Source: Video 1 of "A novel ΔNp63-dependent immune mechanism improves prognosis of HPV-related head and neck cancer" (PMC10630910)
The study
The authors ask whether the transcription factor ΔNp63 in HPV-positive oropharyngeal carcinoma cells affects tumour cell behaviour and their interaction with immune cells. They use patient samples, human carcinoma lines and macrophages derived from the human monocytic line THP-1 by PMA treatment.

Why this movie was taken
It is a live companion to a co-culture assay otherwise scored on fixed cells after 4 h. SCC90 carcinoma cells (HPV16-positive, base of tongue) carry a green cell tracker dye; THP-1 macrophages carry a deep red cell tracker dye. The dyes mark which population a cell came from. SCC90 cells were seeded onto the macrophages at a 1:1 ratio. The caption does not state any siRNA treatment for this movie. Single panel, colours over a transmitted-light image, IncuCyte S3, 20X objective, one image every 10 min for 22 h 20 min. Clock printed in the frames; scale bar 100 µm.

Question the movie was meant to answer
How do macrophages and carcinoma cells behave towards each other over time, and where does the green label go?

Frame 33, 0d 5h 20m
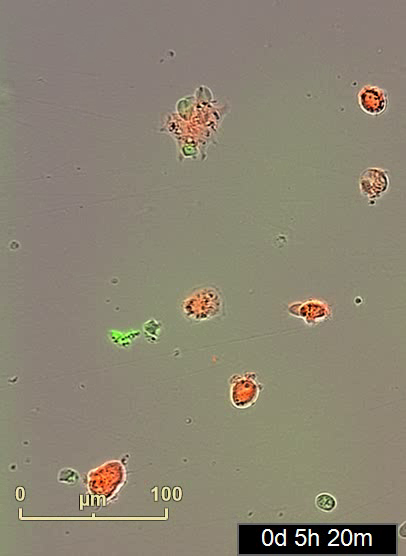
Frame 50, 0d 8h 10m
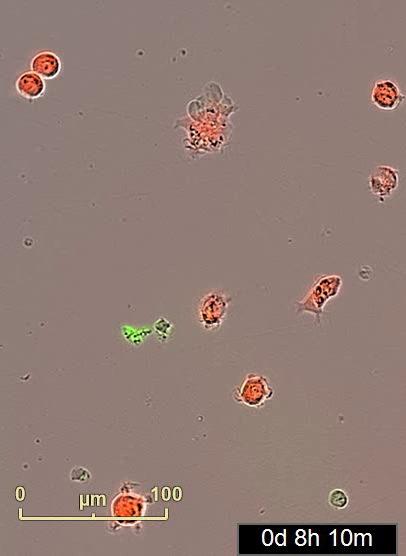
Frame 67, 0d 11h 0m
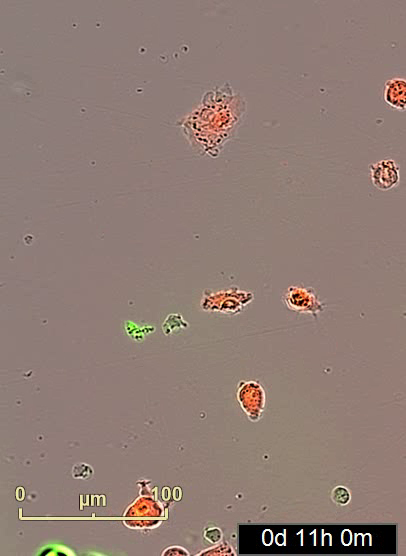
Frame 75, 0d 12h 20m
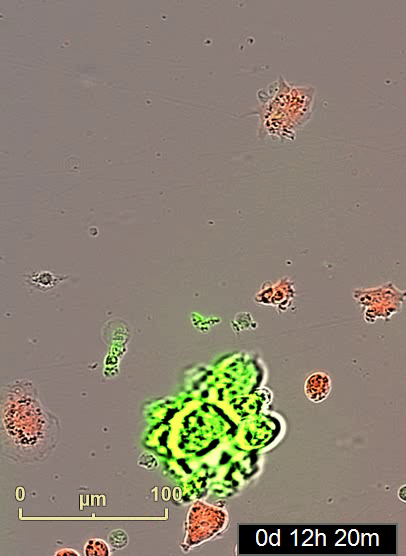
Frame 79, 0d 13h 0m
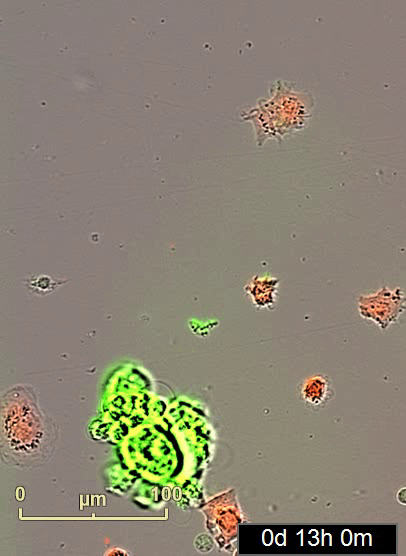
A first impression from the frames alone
Captured tumour bodies may circulate round the macrophage rim in one constant direction. The notes describe separate repositionings, but put together they share one handedness. The lower body goes from bottom (5h20) to right flank (7h0) to upper right (7h20-7h30). An upper-left body slides to the left flank (10h30) and lower left (11h10). A clear body then emerges at the lower margin (13h30-14h0) and moves to lower right (14h20-14h40), right (15h10) and upper right (15h50). All these moves are counter-clockwise as displayed, and the two bottom-to-upper-right trips each take roughly 2-2.5 h, while the macrophage hardly travels. Chiral actin swirling is known in some spread adherent cells. A rotating macrophage cortex that carries phagocytic cargo round the cell instead of inward would be unusual, and is inference from one cell. Cargo identity is not continuous between about 11h30 and 13h20.

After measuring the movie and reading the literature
Stuck tumour bodies shift, but do not circulate
On one macrophage, one stuck tumour-cell body slid about half way round the edge in a little over two hours, but it had earlier drifted the other way, its neighbours hardly moved with it and the macrophage's arms stayed in place, so steady one-way circulation is not supported.

The decisive tests, an actin marker, faster imaging, inhibitors and more macrophages, do not exist here. There is one movie and one informative cell. What follows is about that cell.

A branched THP-1 macrophage catches several green carcinoma bodies in the first hour and keeps them on its edge for hours. The first reader proposed that they circulate in one constant direction. One of the three claimed trips is firmly there; constant circulation is not.

The firm case is the lower body. Between frames 32 and 46 it goes from lower left, under the cell and up the right flank, about 180 degrees counter-clockwise in 2 h 20 min. Against a stuck piece of green debris it shifts about 62 pixels, roughly 43 um, while the macrophage centre varies by 3-5 pixels. So this is not stage drift or a cell walking past a fixed object.

The same track speaks against circulation. From frame 7 to 24 the body drifted clockwise by about 40 degrees, came back, and went clockwise again to frame 32. It stalled for about an hour during the trip, then rested at the upper right from frame 45 to about 56, after which its identity is unsure. The top bodies showed little net movement while it passed. The other two trips are weaker. An upper-left body slipping to the lower left before apparent uptake is judged by eye. The late body moves counter-clockwise over frames 85-92, but is lost at 93; an outline that may be the same one then goes clockwise to frame 98.

A rotating cell should turn its arms. The left spur and foot kept their angle within 2 degrees in five of five comparisons across frames 24-74. The whole-ring version agreed in 12 of 15 pairs; three gave large angles at low correlation. Granule texture showed no net rotation, but that test is weak at 10 min intervals.

The best reading is local handling: protrusions and ruffles moving each body on its own schedule. That cause is inferred. Evidence on the other side is that all three large excursions, and a slow drift of the top body, are counter-clockwise. A weak bias or a dorsal flow above anchored arms stays possible, and mirror orientation is unknown.

The paper uses the movie only as proof of phagocytosis. Sequential handling of several targets, chiral actin swirling and inward bead transport are each known. What remains is one descriptive example, of low interest.

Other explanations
1. Whole rotating cortex or chiral swirl carrying all cargo. For: the largest excursions are CCW. Against: arms fixed in 5 of 5 pairs, neighbours do not co-move, clockwise drift at frames 7-24 and 27-32. About 3%. Arms anchored by adhesion do not exclude a dorsal surface flow above them.

2. Weak CCW bias or dorsal flow without whole-cell rotation. For: 3 of 3 large excursions and the slow top-body drift are CCW. Against: clockwise stretches, different timing, one cell. About 12%.

3. Different objects taken for one. For: the late body's outline is lost at frame 93 and nothing links the cargo across about 71-82. Against for the first trip: followed at every frame 32-46. About 40% for the end of the late trip, about 10% for the first trip.

4. Stage jitter or macrophage moving past a fixed body. For: frames jump and the lower-left cell does leave a body behind. Against for the first trip: about 62 px of displacement in debris coordinates against 3-5 px centroid SD. About 3%; it could account for small angle changes, including part of the clockwise drift, which was measured about the centroid only before frame 24.

5. The late pale outline is a macrophage bleb or ruffle, not a tumour body. It has only faint green. About 35%; no separate channels to test it.

Rivals 3-5 concern individual trips, so they do not add to 100% with the main explanation.

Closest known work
Nearest opened: PMC13117700: macrophages given several opsonised targets engulf one at a time, with membrane extension, retraction and changing polarity. Same: several targets on one macrophage handled unequally and in sequence. Differs: targets sliding round the margin were not described in the passages read.

PMC6432717 (opened): fibroblasts on round islands swirl actin counter-clockwise with nuclear rotation; latrunculin-treated keratinocytes swirl clockwise. Same: handed rotation within a single cell. Differs: internal fibres and nucleus, no surface cargo.

PMC5299216 (opened): beads on fibroblast lamellipodia carried toward the nucleus by actin flow. Same: surface object moved by the cell. Differs: inward, not along the rim.

Abstract only: PMC6705860 (microglial actin waves), PMC9512794 (phagosome motion inside cells), PMC7262594 (modes of corpse engulfment in Drosophila).

Left as new: only the description of one bound body moved about half way round one macrophage. Ten open-access searches found no such report, which does not prove absence.

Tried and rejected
- Whole-frame phase correlation for drift: jumpy, affected by floating clumps and jitter; replaced by a debris fiducial, available for frames 13-74 only.
- Polar granule correlation: recovers injected shifts, but native correlation is 0.05-0.06.
- Outer-radius map: saturated.
- Late-body track after frame 92 and top-body track after about 50: near background; by-eye positions used.
- Whole-ring arm test: 3 of 15 pairs gave 100-150 deg at low correlation, so the claim of fixed arms rests mainly on the left sector. That sector was searched over +/-60 deg, although my printed label says +/-20.
- My first report said the lower body rested at the upper right for more than two hours; the enlarged frames support only about frames 45-56.
- Inside/outside position of any body cannot be decided from these images.

